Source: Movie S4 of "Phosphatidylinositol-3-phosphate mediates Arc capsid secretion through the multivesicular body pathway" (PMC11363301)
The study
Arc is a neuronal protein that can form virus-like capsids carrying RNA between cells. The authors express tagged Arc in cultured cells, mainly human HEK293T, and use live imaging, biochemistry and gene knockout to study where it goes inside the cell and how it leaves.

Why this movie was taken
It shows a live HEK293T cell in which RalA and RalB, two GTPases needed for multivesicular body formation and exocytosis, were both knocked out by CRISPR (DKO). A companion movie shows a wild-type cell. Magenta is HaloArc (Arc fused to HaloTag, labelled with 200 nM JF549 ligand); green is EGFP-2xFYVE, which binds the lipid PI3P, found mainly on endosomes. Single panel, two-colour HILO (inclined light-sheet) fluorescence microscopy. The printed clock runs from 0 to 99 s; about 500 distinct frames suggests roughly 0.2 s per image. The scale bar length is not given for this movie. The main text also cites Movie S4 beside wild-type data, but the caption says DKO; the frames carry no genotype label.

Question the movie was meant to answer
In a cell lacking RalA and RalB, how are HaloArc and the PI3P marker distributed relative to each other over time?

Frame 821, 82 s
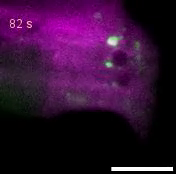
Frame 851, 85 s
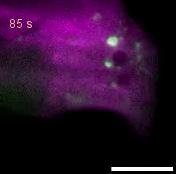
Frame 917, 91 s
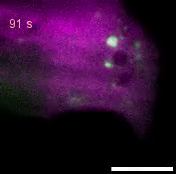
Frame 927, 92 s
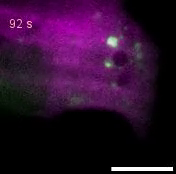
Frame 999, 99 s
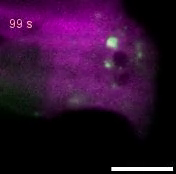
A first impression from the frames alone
Arc on the largest endosome falls late while its PI3P and the cytosolic Arc pool hold nearly steady. Frames: after about 85 s the Arc-rich side weakens and evens out. The notes estimate Arc about 40% below its early level by 96-99 s, with PI3P down only about 10% and cytosolic Arc unchanged. No puff or released Arc is visible. The second Arc-bearing endosome dims only slightly from 66 s, which argues against uniform bleaching. Inference: Arc could be leaving the membrane for the cytosol, degrading or quenching in an acidifying lumen, bleaching while exchanging slowly, or rotating out of the thin section. Loss of Arc without loss of PI3P would mean the two are uncoupled in time as well as in space.

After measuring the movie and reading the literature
Arc patch on one endosome slowly fades
On one large endosome in one knockout cell, the bright patch of the neuronal protein Arc fades by about a third over the second half of a 99-second movie while a lipid marker fades less, but movement through the focal plane or bleaching of the dye could explain it, and the paper's own figure shows a stronger Arc fade on another vesicle without comment.

What cannot be settled comes first. One endosome in one knockout cell was filmed, without z-stacks, laser-dose series, FRAP or a pH marker, so this movie cannot say why its Arc signal falls.

The fall itself is there. Arc above local background ends at 0.63 of its 10-45 s level, while the PI3P marker ends at 0.885 and cytosolic Arc changes little. The loss lies in the Arc-rich pole (107 to 57 grey levels; other half 45 to 39) and shows in luma. It begins near 50 s and steepens after 85 s. Its size runs from 19% to 55% with the background chosen, and PI3P is not strictly steady, since its rim dims while its centre brightens.

Does Arc leave the membrane? Three observations advise caution. In the wild-type PI3P movie, 3 of 4 tracked spots lose more Arc than PI3P, and two recover, one in full; this persists with a fixed background. Second, the present endosome changes from a rim to a smaller filled disc and its rim blurs modestly as Arc falls. Third, Arc on the same endosome swung by about 20% within 5 s earlier on. Movement or tilt of an Arc-rich pole through the section would fit.

Evidence also goes against that account. Vacuole sharpness does not follow Arc from moment to moment, and green here is not clipped. The last 9 s fall, 0.14 in log units with PI3P slightly rising, exceeds any PI3P-steady window in the wild-type movie, though not the early swings here.

Bleaching is the next rival. Both lasers ran together. The paper's Fig. 4Bii shows Arc on a CD63 vesicle fading to dark over 100 s while CD63 persists, with the diffuse Arc haze vanishing too; the caption mentions only colocalisation. But a late, steepening fall is not a simple bleaching curve. The second endosome cannot decide, as its magenta may be largely bleed-through.

I put movement or tilt at about 40%, patch bleaching 27%, real Arc loss or redistribution 23%, the remainder display effects or quenching. An artefact is therefore the more likely class, not a proven one. For this cell the paper shows one still image and profile. A related fade is in print, unremarked, in Fig. 4B. What remains new is small: a pole-specific fade on one PI3P endosome. Raw single-channel z-stacks at two laser powers would separate the rivals.

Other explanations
1. Bleaching of a slowly exchanging Arc patch while cytosolic Arc mixes, about 27%. For: both lasers on concurrently; in Fig. 4Bii Arc on one CD63 vesicle vanishes over 0-100 s while CD63 remains, and the diffuse Arc haze in that panel disappears too; in S6 nuclear Arc fell from 100 to 74; an S7 Arc spot fell from 6,050 to 3,900, mostly early. Against: in S4 nearly flat for 45 s, then steepening (-0.4 to -1.5%/s; a flat-then-fall fit beats one exponential), which simple bleaching does not predict; second spot barely dims (weak control); S6 spot fell only about 19% and was clipped.
2. Real Arc loss or redistribution with PI3P kept, about 23%. For: pole-specific, steepens after 85 s with PI3P not falling; Fig. 4Bii shows a like pattern with CD63. Against: no puff or traceable rise elsewhere; one endosome; early swings as large; rim blur.
3. Mixture or display effects including bleed-through, about 8%. Magenta tracks green on other spots with slope 0.32-0.41. If a coefficient of 0.3 were all bleed-through, the true Arc fall would be about 80%; coefficient unknown.
4. Lumenal quenching, about 2%: untested.

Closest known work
PMC11363301 (source; opened): nearest. Fig. 4Bii shows Arc fading on 1 CD63 vesicle while its marker stays; same protein and dye, different marker and cell, not discussed. What is left as new here is only the same kind of fade on 1 PI3P endosome in 1 DKO cell, pole-specific, cause unknown. PMC8946653 (opened): FYVE/PX probes and EEA1 leave endosomes when Vps34 is inhibited; there PI3P is removed, here it largely remains. PMC11884790 (opened): birnavirus VP3 leaves PI3P liposomes faster than 2xFYVE in vitro; different protein, no live endosome. PMC3072527 (abstract only): APPL1 lost from endosomes while EEA1 staining remains, under proteasome inhibition. Searches in checks found no report of Arc leaving PI3P endosomes.

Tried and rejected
Onset at 85 s as a discrete event: not supported, best step 51 s, though the slope steepens then. Near-identical successive frames: none among those kept. Chroma compression as sole cause: rejected by luma. Uniform bleaching: not supported by flat cytosol. One exponential bleaching decay: fits worse than flat-then-fall. Display clipping of green in S4: not found, so my earlier emphasis on saturation is withdrawn. Vacuole sharpness as a moment-to-moment focus proxy: failed. Second endosome as a clean bleaching control: rejected. Bleed-through from the dark left region: slope 0.8-0.9 mixes thickness with both dyes, unusable. S6/S7 regressions near zero use other GFP constructs and scalings. Search on focus artefacts: nothing relevant.

